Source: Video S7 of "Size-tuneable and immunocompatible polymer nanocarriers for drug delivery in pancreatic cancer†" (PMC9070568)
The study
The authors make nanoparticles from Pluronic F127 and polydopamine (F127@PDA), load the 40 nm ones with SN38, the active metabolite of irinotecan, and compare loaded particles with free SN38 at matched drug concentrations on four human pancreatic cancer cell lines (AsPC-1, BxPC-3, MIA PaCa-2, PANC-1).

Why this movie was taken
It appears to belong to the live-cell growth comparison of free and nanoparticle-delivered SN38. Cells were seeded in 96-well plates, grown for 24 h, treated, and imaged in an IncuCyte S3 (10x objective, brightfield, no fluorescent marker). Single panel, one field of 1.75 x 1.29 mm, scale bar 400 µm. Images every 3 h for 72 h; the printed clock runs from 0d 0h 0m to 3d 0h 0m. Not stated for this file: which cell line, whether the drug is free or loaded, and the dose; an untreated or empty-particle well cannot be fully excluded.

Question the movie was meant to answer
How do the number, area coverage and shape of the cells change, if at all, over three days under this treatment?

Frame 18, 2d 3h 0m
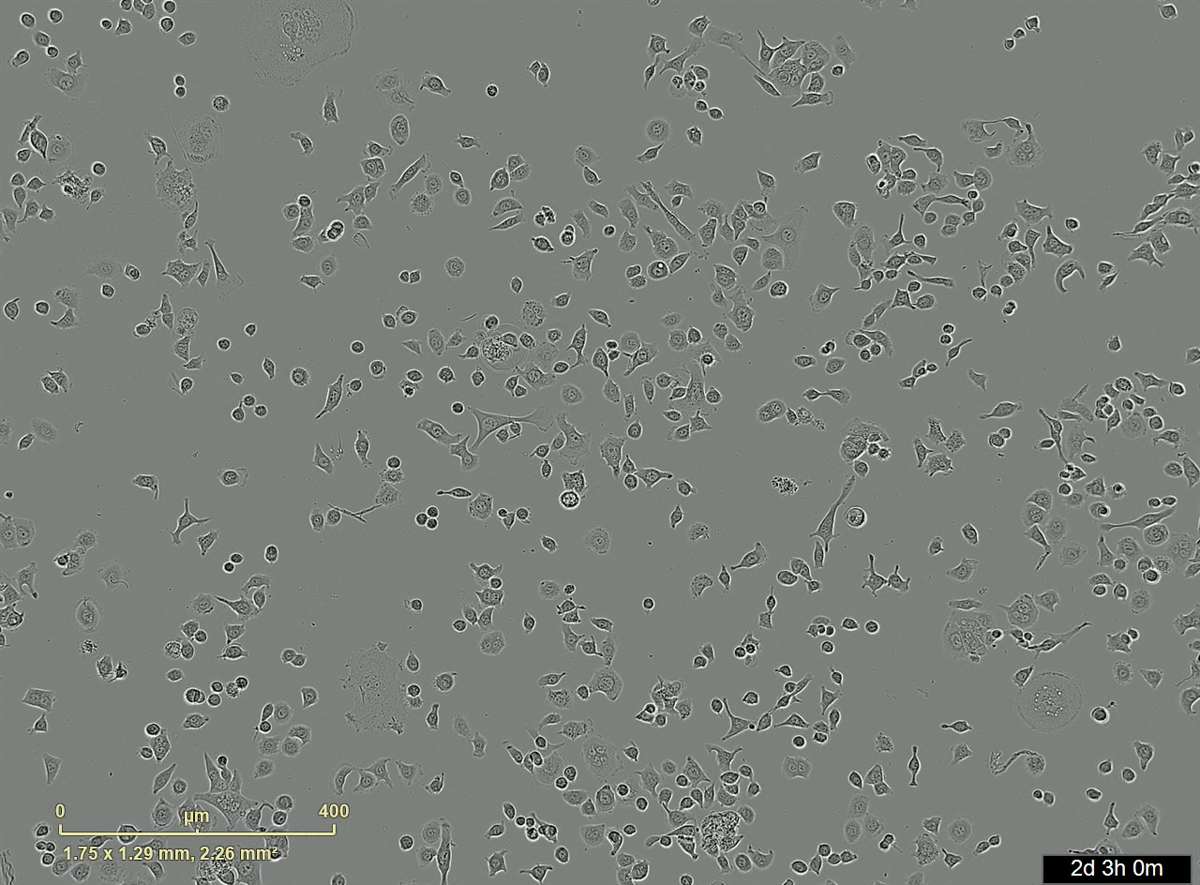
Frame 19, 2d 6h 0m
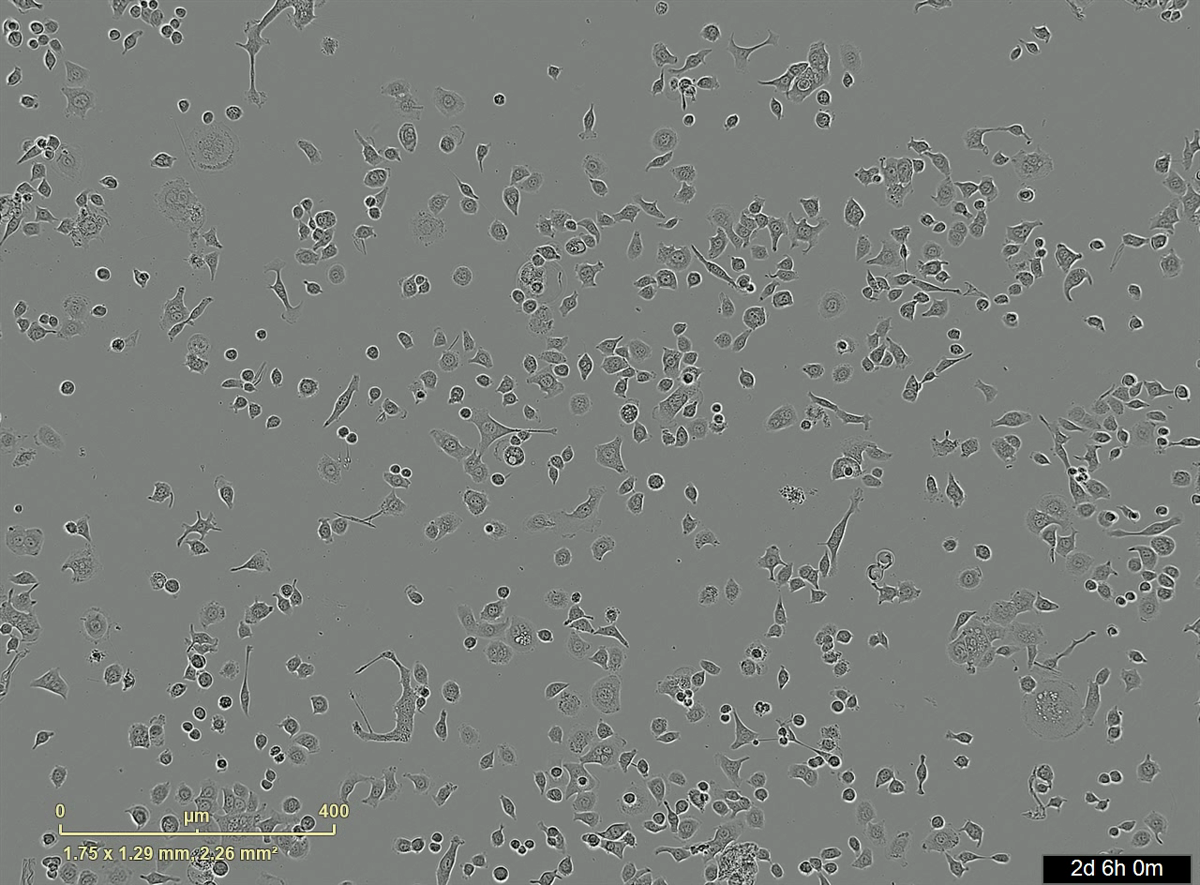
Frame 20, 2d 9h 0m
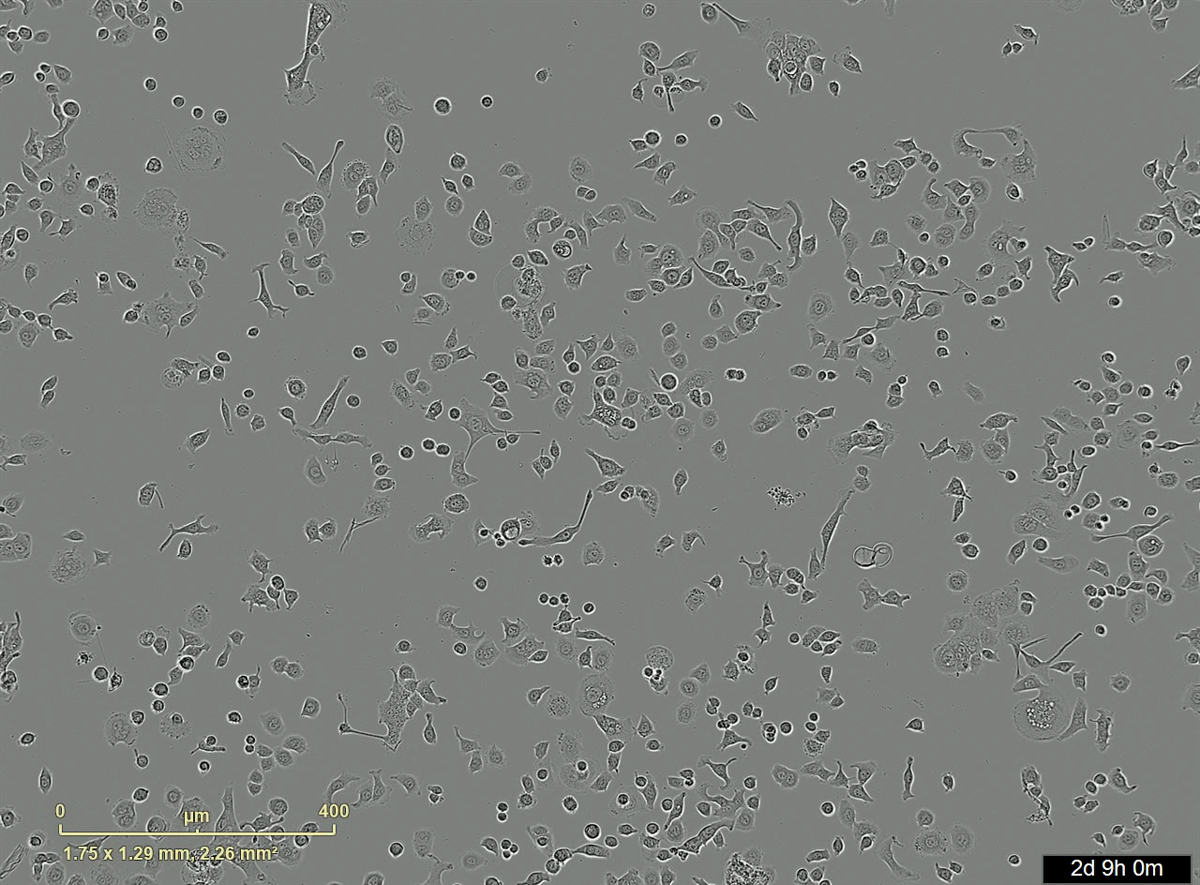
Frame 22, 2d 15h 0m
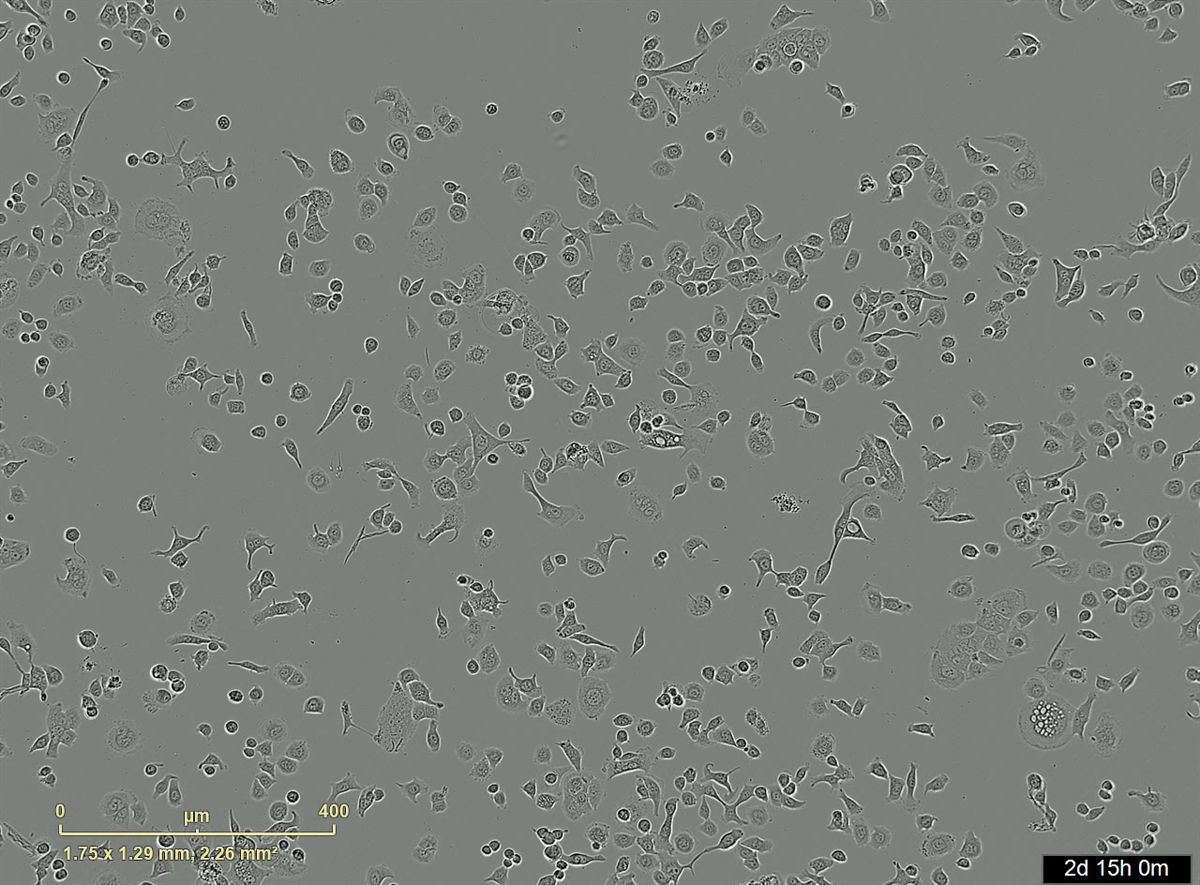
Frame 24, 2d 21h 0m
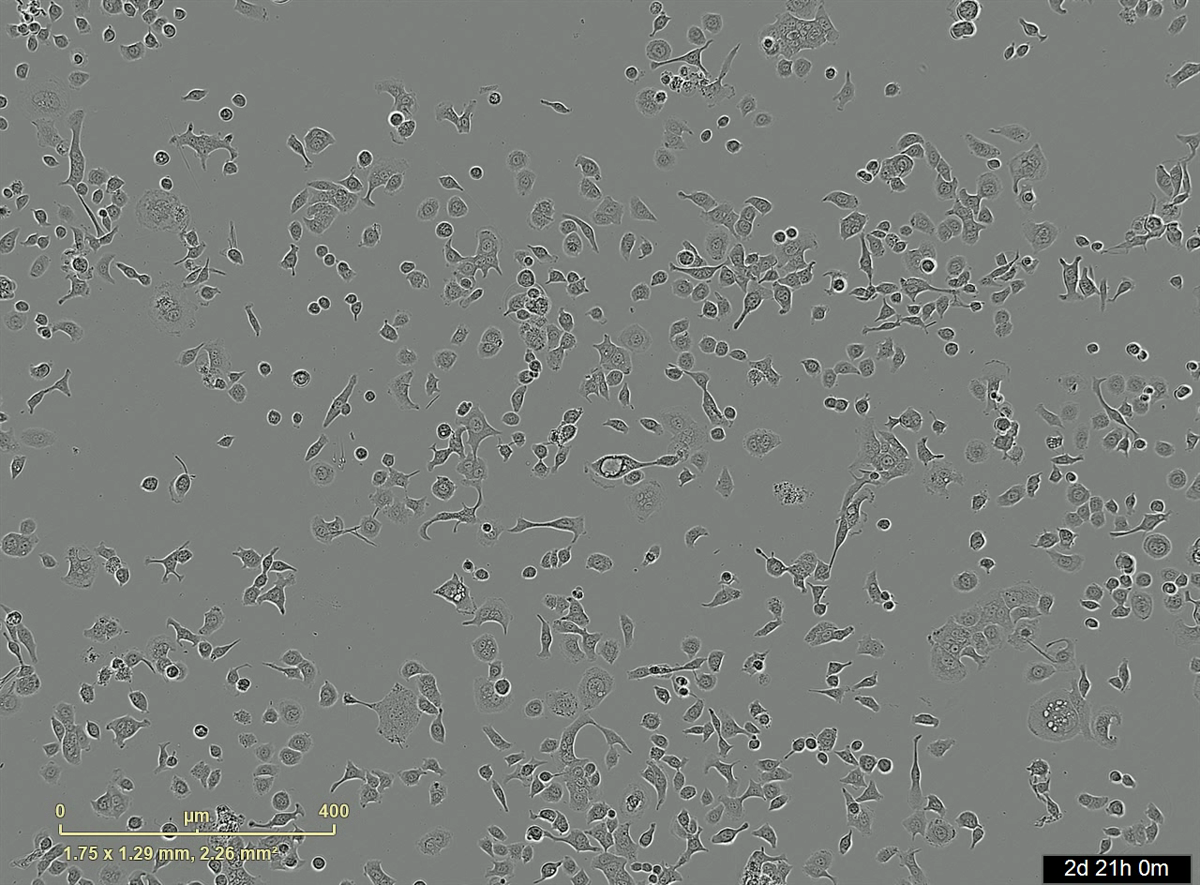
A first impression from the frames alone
A giant cell fills with vacuoles, then largely reverses the swelling while still attached. Seen: from about 51 to 63 h clear vacuoles grow and pack around the cell centre inside a nearly unchanged outline. The body draws in at 66 h and is a thin sheet again by 69 h, and by 72 h the large vacuoles have given way to a dense field of small ones. Established: vacuoles from macropinosomes or endosomes can swell, fuse and fragment, whereas methuosis-like vacuolation often ends in detachment. Inference: the cell reverses a fluid-trafficking imbalance over about 20 h, which is not the usual one-way path to death. A link to particle uptake or SN38 is unproven.

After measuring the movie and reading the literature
Giant cell's large vacuoles shrink as it re-spreads
In one of four bubble-filled pancreatic cancer cells followed, a very large flat cell gained big clear bubbles while its spread area halved, then showed mostly small ones after spreading out again, still attached when filming stopped.

Three tests the claim needs could not be run: a fluid or membrane marker, finer time sampling, and a control well (the probable control and empty-particle movies stayed closed). What follows is one cell; three other vacuolated cells followed show no clear reversal.

Seen: a giant, flat cell in the lower right is traceable in every frame from 30 to 72 h. Bodies wider than 4 um are essentially absent until 51 h, reach ten at 63 h, still number seven at 69 h, and are three at 72 h, among 64 mostly small bodies. Small precursors appear by 45 h.

The first reading erred on the outline. Spread area falls from about 7500 um2 at 48 h to 4700 at 60 h and 3500 at 66 h, then reaches 6900 at 72 h (single hand-fitted ellipses). Large-body count and area move oppositely (Spearman -0.84, nine frames of one cell).

Two measurements go against a full reversal. Summed small-body area rises from 391 to 570 um2 between 69 and 72 h, and ends well above its 48 h value of 153; an overlapping neighbour may inflate it. And frame 26 repeats frame 25, so the recovered state is one time point. 'Large vacuoles replaced by small ones' is as far as the pixels go.

Could thickening alone make vacuoles look larger? Equal counts at 60 and 69 h, at equal area, allow it; two against ten at 57 and 63 h, also at equal area, speak against it. It probably contributes.

Elsewhere, cell C here keeps a large inclusion. In s009, cell A ends with its highest large-body count, and cell B re-spreads with two prominent vacuoles left.

The best account, by inference, is transient swelling of endocytic compartments linked to contraction and re-spreading. MCF-10A cells break up and eliminate a giant macropinocytosis-like vacuole as they re-adhere, and endolysosomal vacuoles resolve after inhibitor washout. Chemotherapy-type senescence vacuoles remain a rival. What is left as new is a single case without seen detachment or known washout; SN38 was probably present, and its role is untested.

The source paper's text passages, Figs 3, 7, S17 and S18 report confluence and viability, not vacuoles. Coverage growth resembles its AsPC-1 10 nM curves, an inference about cell line.

Verdict: a real event in one cell, ordinary in kind, with reversal only partly shown.

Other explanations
(a) Optical: vacuoles roughly constant, brighter and crowded when the cell thickens. FOR: count and area anticorrelate; equal counts (7, 7) at equal areas (4727 um2 at 60 h, 4938 at 69 h); 2 and 3 at 6756 and 6920 um2 (54, 72 h). AGAINST: 2 against 10 large blobs at 5541 and 5464 um2 (57, 63 h); all a check. Not excluded, since one ellipse per frame is rough: 20% as main cause, likely contributes. (b) Senescence vacuoles through macropinocytosis, as with etoposide/bleomycin (PMC7948989). FOR: giant flat cell, probably an SN38 well. AGAINST: well grows from 14 to 40% coverage; no control. 10% as a drug cause; overlaps with the main account on compartment. (c) Lipid, mucin or several nuclei. FOR: no stain. AGAINST: count changes within 3-6 h. 10%. (d) Engulfed material or entosis. FOR: other cells hold large round inclusions. AGAINST: many graded bodies, no entry seen. 7%. (e) Methuosis: attached and re-spread at 72 h; later fate unseen. 3%.

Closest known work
Nearest: PMC11542918 (opened): giant macropinocytosis-like vacuole breaks into small ones and is eliminated as cells re-adhere. Same: large vacuole lost with spreading, cell stays alive. Differs: MCF-10A, suspension plus latrunculin then washout; here many vacuoles, cell never seen to detach, trigger unknown, and clearance not shown. Left as new: one such case in an attached giant pancreatic cancer cell. PMC10803372 (opened): SB203580/apilimod endolysosomal vacuoles, most cells normal within 8 h of SB203580 washout, DU145; differs by inhibitor and washout. PMC7948989 (opened): etoposide/bleomycin senescence vacuoles, the etoposide ones shown to take up dextran, U2OS; no reversal in passages read. PMC5342458 (opened): vacuolization can be spontaneous, transient or irreversible; transient kinds are described as lasting only while an inducer is present. PMC4329815 (opened): macropinosome vacuolization and methuosis; fatal end not seen here. PMC11581322 (abstract only): transient vacuolization after BK virus entry.

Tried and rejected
Automatic search for vacuole clusters in both movies: at its threshold it found this cell at 63-69 h, cell C at 66 h, a clump at 6-30 h and two single hits in s009; it missed A and B in most frames, so it cannot give a frequency or prove absence. Cell C: large round inclusion still present at 72 h, not a reversal. Cells A and B in s009: summed blob area does not fall by 72 h, not counted as repeats. Cell replacement and whole-frame defocus judged unlikely by eye. Attribution to SN38 or particles dropped: no control movie examined.

